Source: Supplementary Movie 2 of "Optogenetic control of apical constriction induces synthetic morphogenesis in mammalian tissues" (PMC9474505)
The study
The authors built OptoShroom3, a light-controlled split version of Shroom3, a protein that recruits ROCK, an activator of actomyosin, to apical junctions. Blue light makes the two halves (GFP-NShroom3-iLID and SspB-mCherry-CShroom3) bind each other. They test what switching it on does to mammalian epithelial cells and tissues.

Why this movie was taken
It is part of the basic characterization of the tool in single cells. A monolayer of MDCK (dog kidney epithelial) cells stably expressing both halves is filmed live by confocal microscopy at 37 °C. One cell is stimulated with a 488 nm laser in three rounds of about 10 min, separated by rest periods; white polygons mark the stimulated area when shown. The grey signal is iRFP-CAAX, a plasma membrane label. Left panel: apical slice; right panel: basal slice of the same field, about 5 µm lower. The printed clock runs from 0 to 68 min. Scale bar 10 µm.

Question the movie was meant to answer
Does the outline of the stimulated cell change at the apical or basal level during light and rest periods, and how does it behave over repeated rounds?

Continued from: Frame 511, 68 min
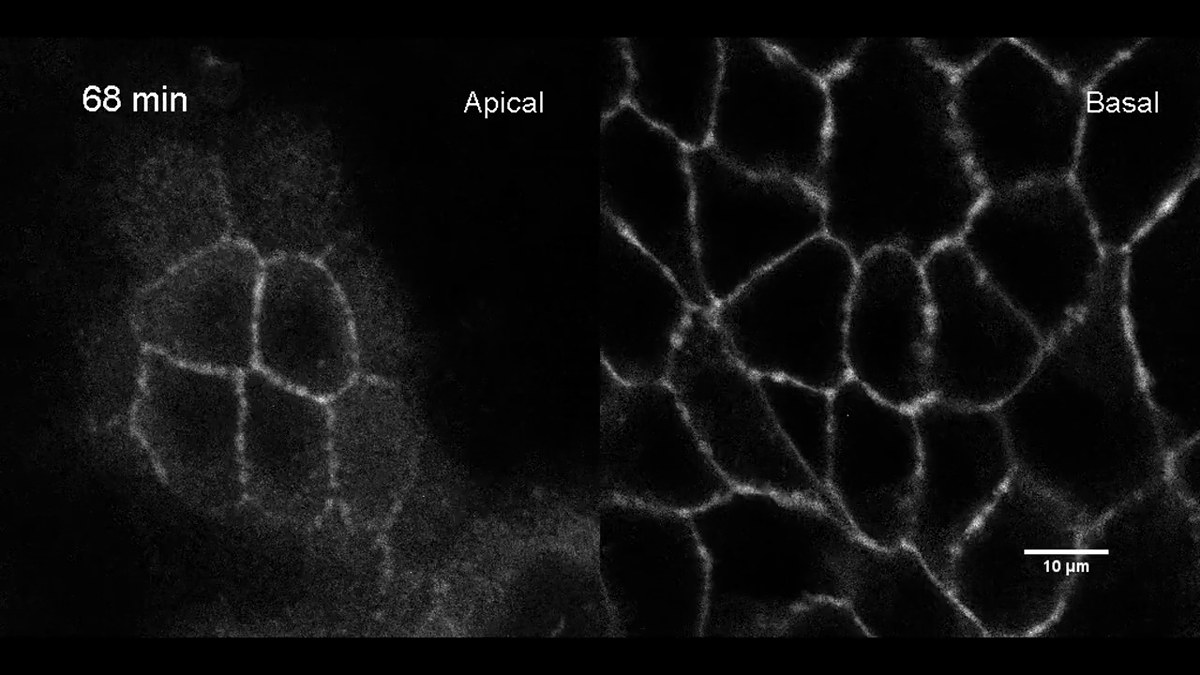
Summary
MDCK cells form a sheet joined by apical junctions lined with actomyosin. Blue light should rejoin the Shroom3 halves there, recruit ROCK and tighten the stimulated cell's myosin belt. Only membrane was imaged here, so that chain is inferred; in a companion movie of the same cell line, the CShroom3 half gathers on a lit cell's junctions within about a minute. The sheet kept its shape through about 8 min of rest. In round one (light 10–19 min) the apex shrank from about 170 to 131 µm² by 20–21 min, then recovered to almost 160 µm² by 29 min. In round two (30–39 min) it fell to about 126 µm² and returned to 151 µm² by 48 min. Round three (50–59 min) was weaker, down to about 133 µm² at 60–61 min, followed by mostly sideways widening to about 164 µm² at 69 min. Each time the base widened as the apex narrowed and narrowed as it reopened. The later returns to 0 min are replays, so there were three responses.

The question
The movie answers this for one cell. The apical outline constricts in light and re-expands in rest, by about 23%, 20% and 12% in the three rounds, starting within about two minutes of light and reversing about two minutes after it ends. The basal outline also changes, but in the opposite direction: about 146 to 166 µm² in round one, 159 to 175 in round two, and 165 to roughly 170 in round three, with partial returns between and 156 µm² at the end. Other cells' bases show no comparable widening pulse, and a focal shift would not readily narrow one level while widening the other. The final apex is about as large as at 0 min but rounder, with its lower corner incompletely returned. One cell, sheet drift, small focal shifts and no control illumination limit the conclusion.

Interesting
1. The apex narrows while the base swells, so the cell flips from broader on top to broader below. Contents displaced downward would do this; in a simulation, raised apical contractility alone pushed the lateral surface outward into a drop shape (PMC12005724). I am confident of the opposite movement here, not of conserved volume. Full z-stacks giving volume and height through each round would test it.

2. The response is not confined to the marked cell: the left neighbour's apex shrinks by roughly a tenth in step with each light period. The shared left contact shortens without moving sideways, while the lower border shortens to about 7 µm in round two. In the companion movie CShroom3 also brightens along adjoining junctions beyond the marked area, so stray light or shared recruitment is plausible, but transmitted tension is not excluded. Imaging CShroom3 and myosin in a lit cell bordered by cells lacking the tool would separate these.

3. The apex re-expands only about two minutes after light ends, and recovery takes most of the rest. iLID recruitment falls with a half-time near 20 s in HeLa cells (PMC10393062), so ROCK and myosin activity, or junction mechanics, may outlast the Shroom3 link. I am fairly sure of the lag, not its cause. Imaging mCherry-CShroom3 and a myosin reporter after light-off, with and without a ROCK inhibitor added then, would help.

